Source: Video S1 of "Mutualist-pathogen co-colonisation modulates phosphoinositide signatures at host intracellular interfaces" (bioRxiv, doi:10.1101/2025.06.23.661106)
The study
The authors made Nicotiana benthamiana plants expressing phosphoinositide biosensors and imaged roots colonised by the mutualistic arbuscular mycorrhizal fungus Funneliformis mosseae, the pathogenic oomycete Phytophthora palmivora, or both.

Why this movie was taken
To follow a PI(4,5)P2 sensor over time in living roots colonised by F. mosseae, grown in an AMSlide for non-invasive imaging. The plants stably express P24Y (Citrine-2xPH-PLC, UBQ10 promoter), made by the plant cells; it binds the membrane lipid PI(4,5)P2. Grey shows Citrine; no separate fungal marker is described. Confocal; projections are likely but not stated for the movie. It is a composite of four panels (2 x 2), apparently four separate root regions, each with its own clock: 0 to 120 min in the top panels, 0 to 75 min in the bottom panels. About 12 distinct frames; the interval is not stated. Each panel has its own scale bar; length not stated for the movie (10 µm in the related figure).

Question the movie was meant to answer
Where is the PI(4,5)P2 sensor signal around intracellular fungal structures, and does its distribution change over time?

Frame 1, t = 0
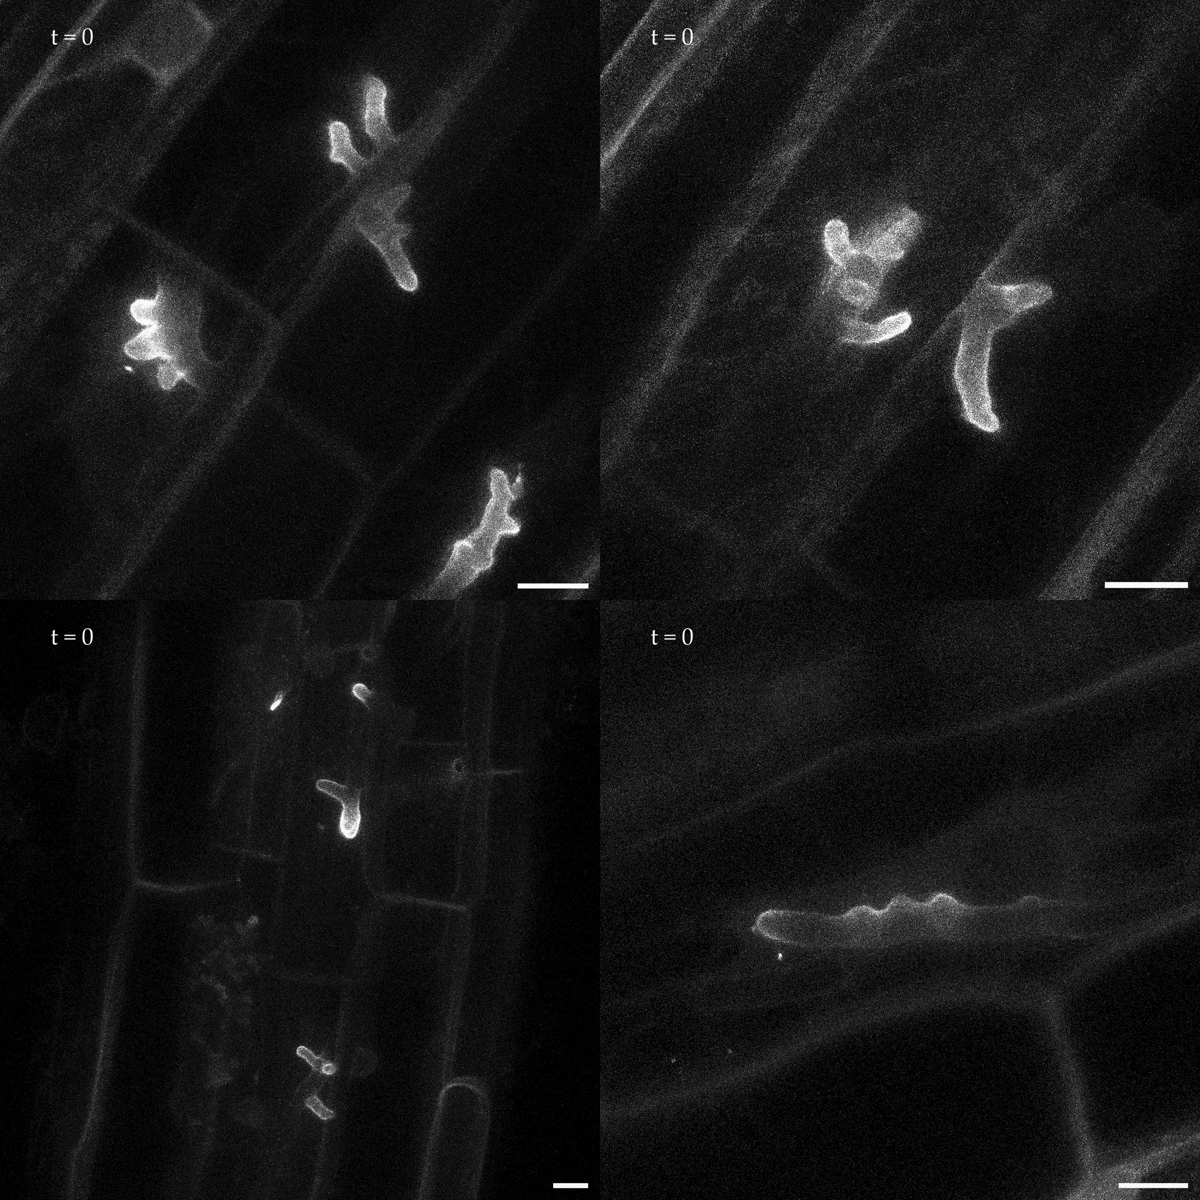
Root cortical cells here are hosting *F. mosseae*, which pushes hyphae through the cell wall and branches into arbuscules without breaching the plant's membrane. The host cell wraps each branch in newly built periarbuscular membrane, continuous with its plasma membrane, across which phosphate and lipids or sugars are traded. P24Y's PH domains bind PI(4,5)P2 on the cytoplasmic face of host membranes, so Citrine reports where the plant keeps this lipid. In other plant cells, PI(4,5)P2 helps organise exocytosis, endocytosis and actin, notably at growing pollen tube and root hair tips. The time course asks whether its pattern around the fungus is fixed or shifts as structures develop.

At the start, the sensor is already strongly polarised: host membrane around stubby, sparsely branched intrusions far outshines the plasma membrane along the cell borders. Within single structures, rounded tips and short side lobes are often brightest while the trunks behind them are dimmer; one long, hypha-like intrusion carries signal at its end and on a row of bumps along one flank, possibly incipient branches. A finely branched cluster, probably a more developed arbuscule, is only faintly labelled. Enrichment may therefore mark young, expanding membrane, but growth is not yet shown, and overlapping membrane could add brightness.

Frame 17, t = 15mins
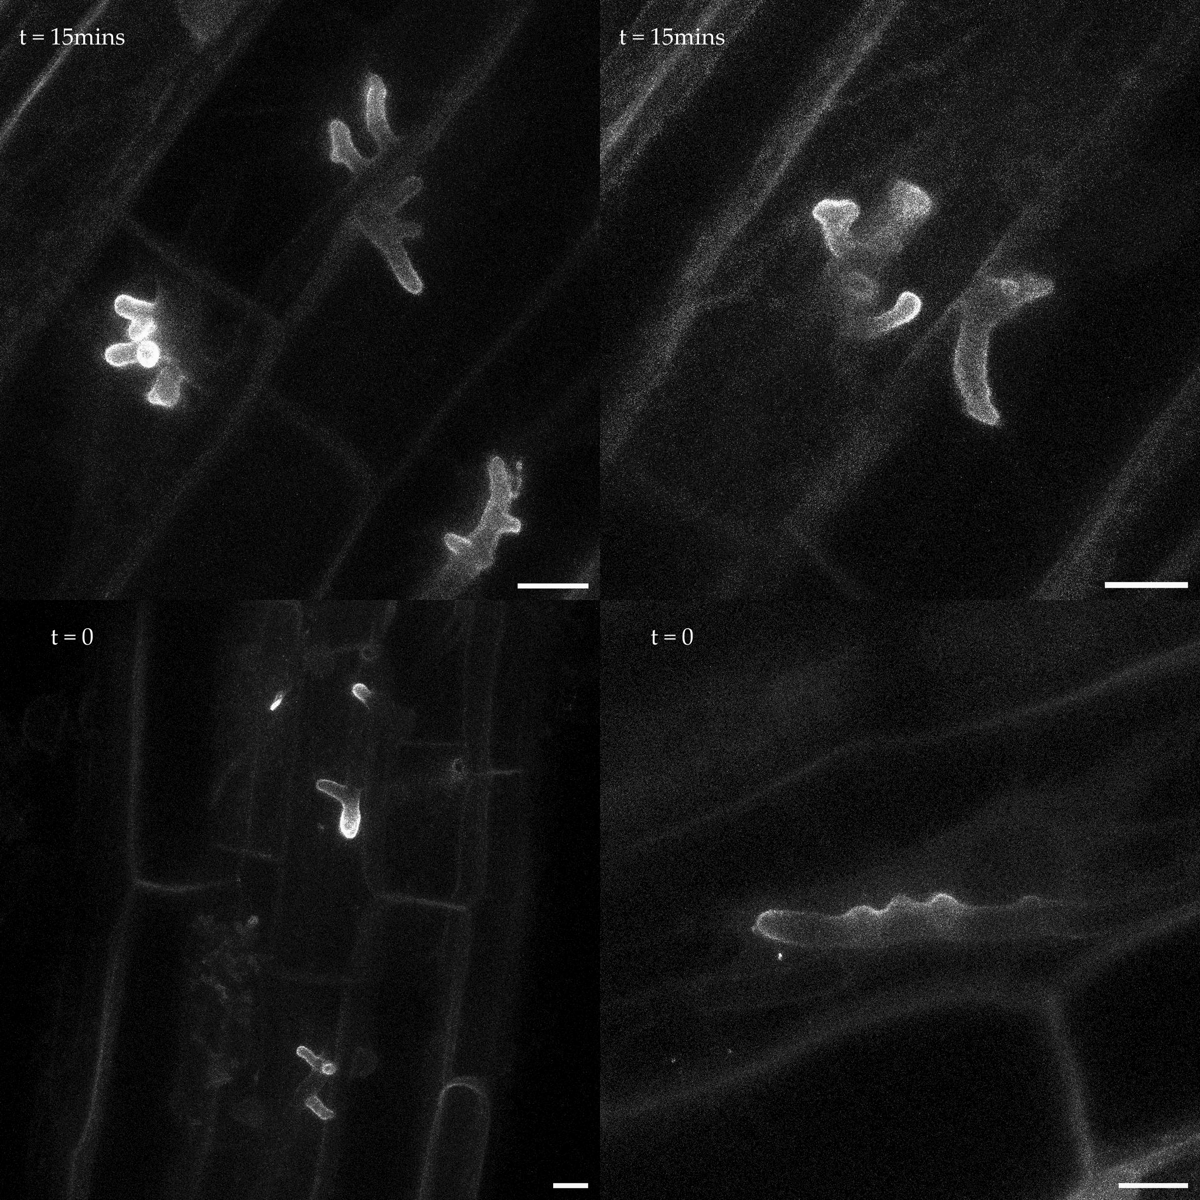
The fungus is actively branching within 15 minutes, and the host is remodelling its surrounding membrane to match. In one cortical cell, a branch with a single rounded tip has broadened into a two-cornered head, probably the start of a dichotomous fork (the branching mode reported for *F. mosseae* in rice cortex, PMC13282384), and P24Y is concentrated along its leading edge. A neighbouring curved branch has its strongest signal at its upturned end, while its base is dim. In another root region, stubby lobes have become distinct fingers with bright rims. On a nearby thick intrusion, a low flank bump has become a short side branch while the main tip has advanced by about a sixth of a scale bar.

The intrusions rising from the cell walls, in contrast, keep nearly the same outline and lose signal. This supports the earlier link between PI(4,5)P2 and growing membrane. The lipid probably helps direct vesicle delivery there, though secretion is not visible and a focus shift could contribute to some shape and brightness changes. The lower two regions are still at their starting time point.

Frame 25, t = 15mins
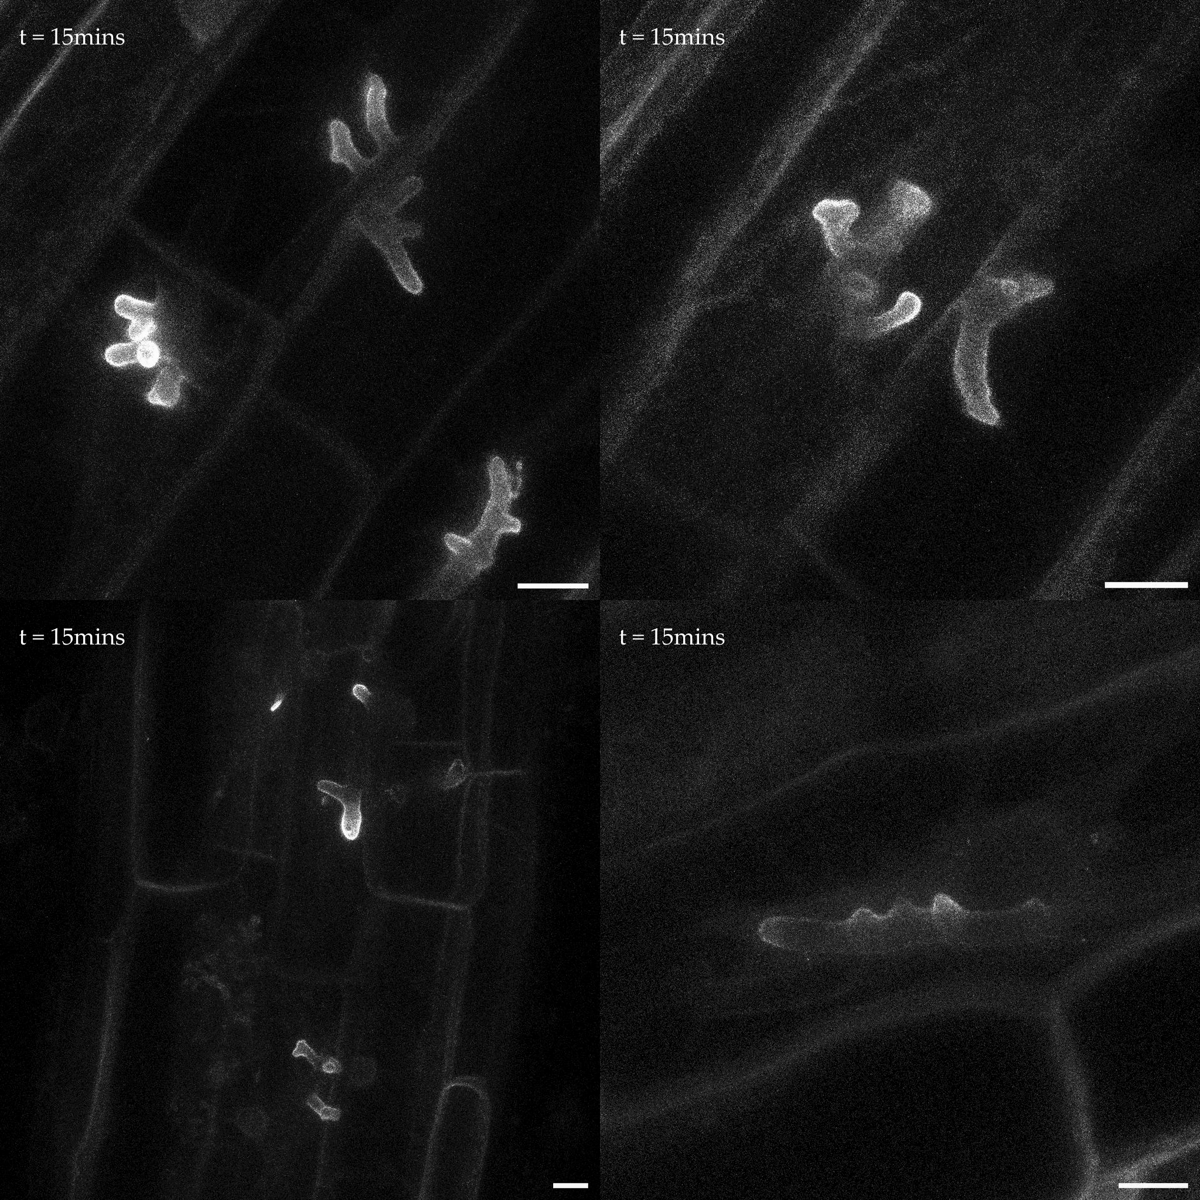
The fungus is now putting its growth into side branches in the long, hypha-like intrusion, and the host is holding PI(4,5)P2 where the surface bulges most. Over 15 minutes in the two lower regions, one bump on the flank has become a taller, more pointed protrusion that keeps about nine-tenths of its starting P24Y signal, while its two nearest neighbours and the main tip lose roughly a third. Those neighbours stay low, and the main tip has not advanced. This strengthens the earlier guess that the bumps are incipient branches, at least for this one. The host probably maintains the lipid patch by patch, perhaps through local PIP5-kinase activity. Bleaching is an unlikely cause of the losses, because the cell borders stay as bright, but a focus shift could contribute.

In the other lower region, two short branches now end in broader, angular heads, resembling the early forks seen above. A larger intrusion nearby keeps its bright rounded end with little change in shape, so enrichment does not always mean visible growth. The finely branched cluster remains faint. The upper regions have not advanced.

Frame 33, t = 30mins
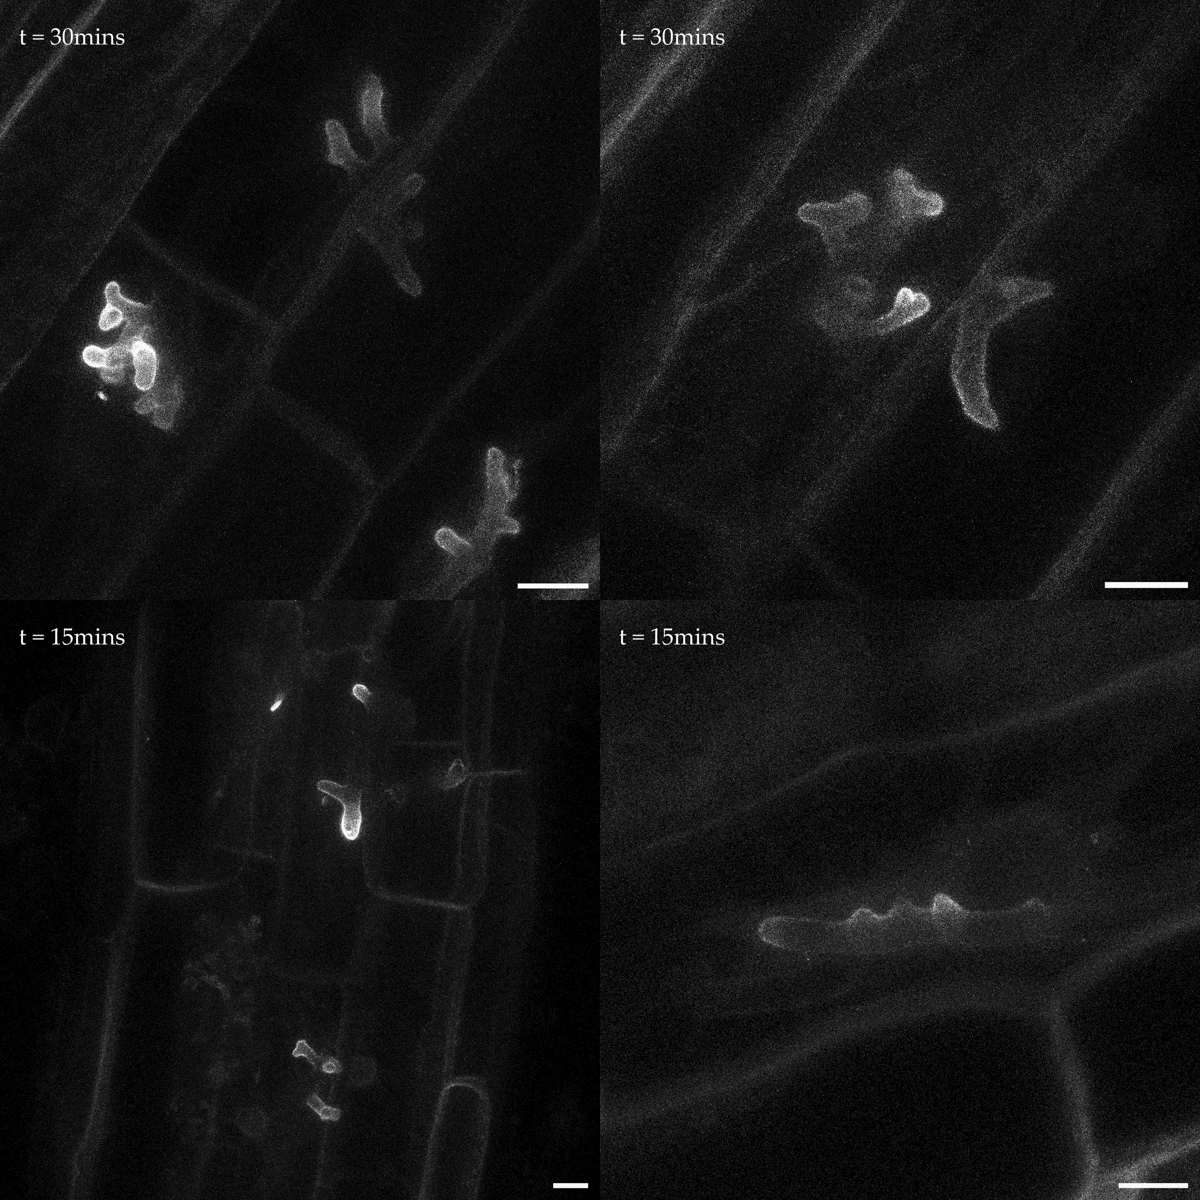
The fungus is forking its young branches, and the host's PI(4,5)P2-rich membrane follows the newest tips. In one cortical cell, the two-cornered head has opened into a pair of spreading arms, confirming the predicted fork, and its neighbour has also become two-lobed. The curved branch, with one rounded end 15 minutes ago, now has a notched double tip and the strongest P24Y signal in that cell, while the wider fork beside it has dimmed. The intrusion at the cell wall keeps its shape and dims, but the plasma membrane there loses a similar share, so that loss need not be local.

In the other upper region, the stubby cluster has gained a forked end and longer fingers, although one finger seen end-on may partly have tilted into view. The single side branch of the nearby intrusion has lengthened and keeps a bright cap, losing only about a tenth of its signal while its trunk loses nearly half and the cell borders barely change. Focus may contribute, but such selective retention suggests the host makes or keeps PI(4,5)P2 locally where membrane is being added, then probably lowers it along the older trunk. The lower regions have not advanced.

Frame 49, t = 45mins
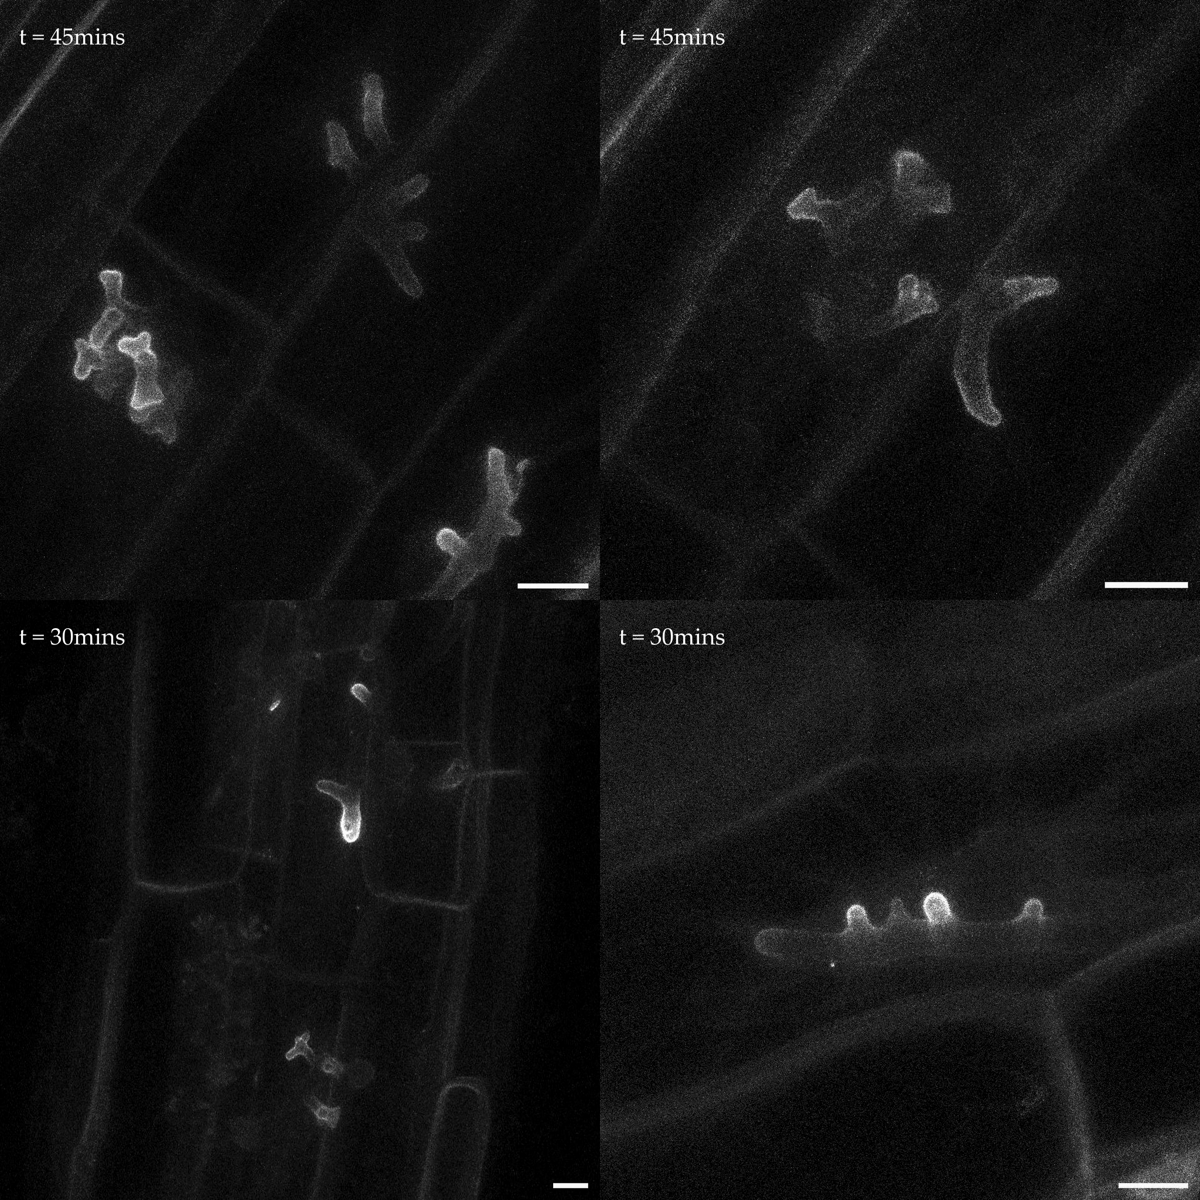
The fungus is turning flank bumps into true branches, and the host is concentrating PI(4,5)P2 over most of the emerging tips. On the hypha-like intrusion, now at 30 minutes on the lower regions' own clock, three bumps are rounded knobs with P24Y caps that have brightened by more than half since the last frame there, so two of the low neighbours have joined the early leader. The fourth outgrowth, between them, is slender and faint although it is about as tall as the two newer knobs. The main tip fades while the caps brighten, which bleaching cannot explain; the host probably enriches the lipid independently, and unequally, at each outgrowth site. In the other lower region, a short two-cornered branch becomes three-armed.

In the upper cluster, rounded fingers have become flared or two-lobed ends, with signal along the new edges but less intense than on the earlier round tips. Forked heads in the other upper region also broaden and dim, and the notched end of the curved branch spreads into a lobed head. Perhaps enrichment peaks before a tip splits, then is redistributed among its daughters, though focus could contribute. The intrusion at the cell wall is not simply winding down: its side arm is sharper and brighter even as the plasma membrane nearby keeps dimming.

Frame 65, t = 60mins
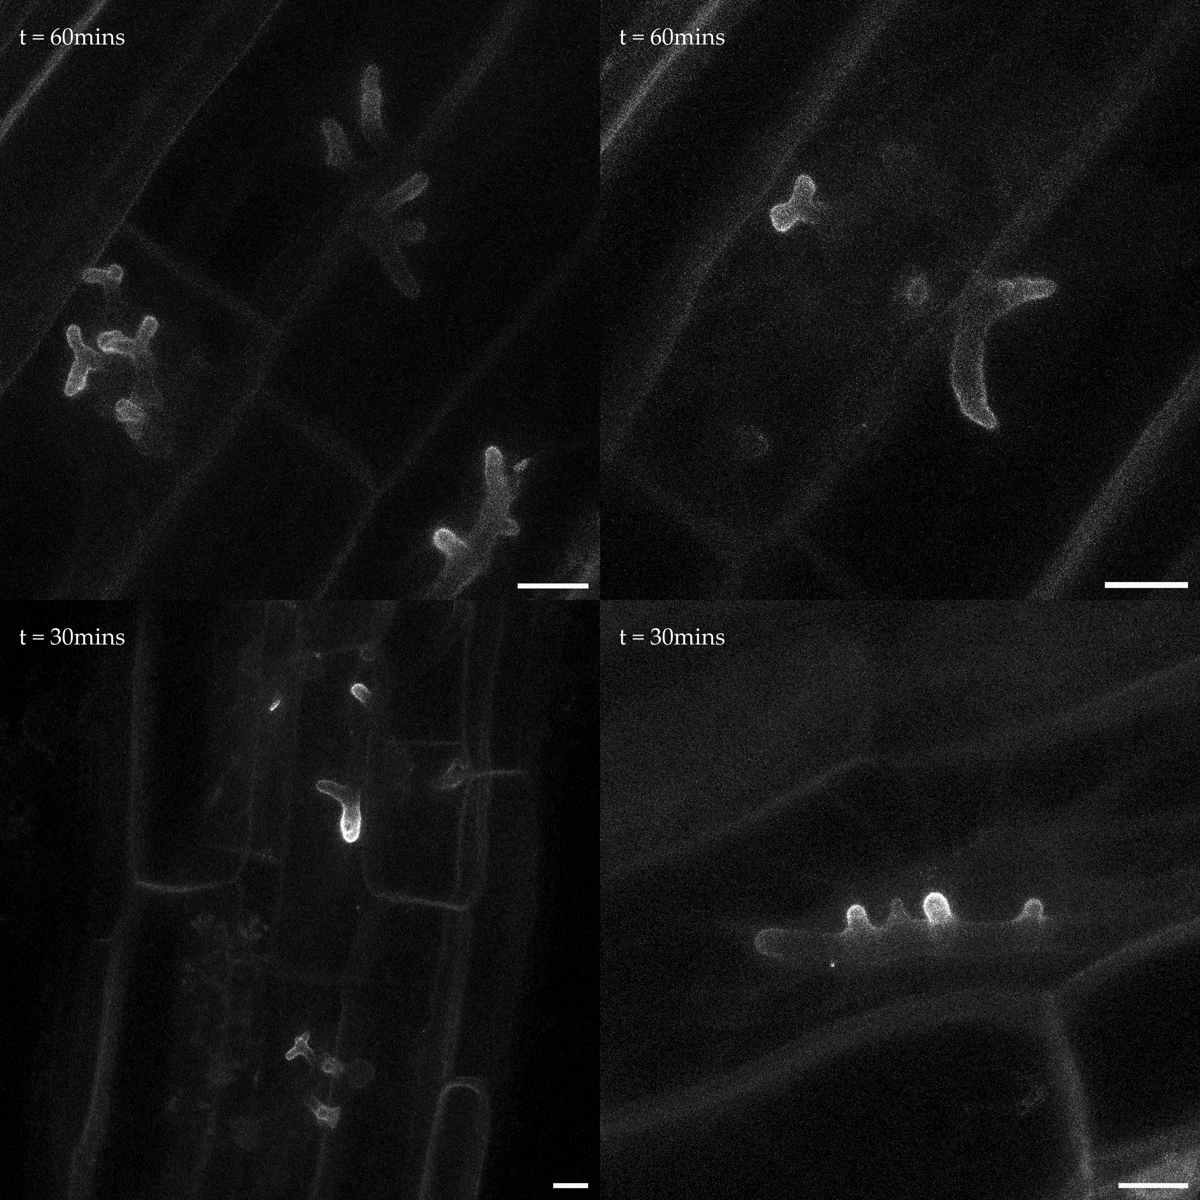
The fungus is completing another round of dichotomous branching, and the host is dividing its PI(4,5)P2-rich membrane between the daughter tips. In the upper cluster, ends that were flared 15 minutes ago have opened into pairs of separate arms, and the topmost one has spread into a T. P24Y outlines these arms, often most strongly at their rounded ends, while the connecting stalks fade. In the other upper region, a triangular head has likewise become two bright lobes. This supports the idea that the lipid is redistributed among daughters as a tip splits, probably so that each can guide its own membrane delivery.

The neighbouring heads in that cell have nearly vanished, leaving a small ring and faint traces. Because whole outlines are lost, they have probably moved out of focus, though PI(4,5)P2 loss or branch collapse cannot be excluded. Longer fingers and the intrusion at the cell wall barely change shape, so remodelling remains concentrated in the young forks. The lower regions have not advanced.

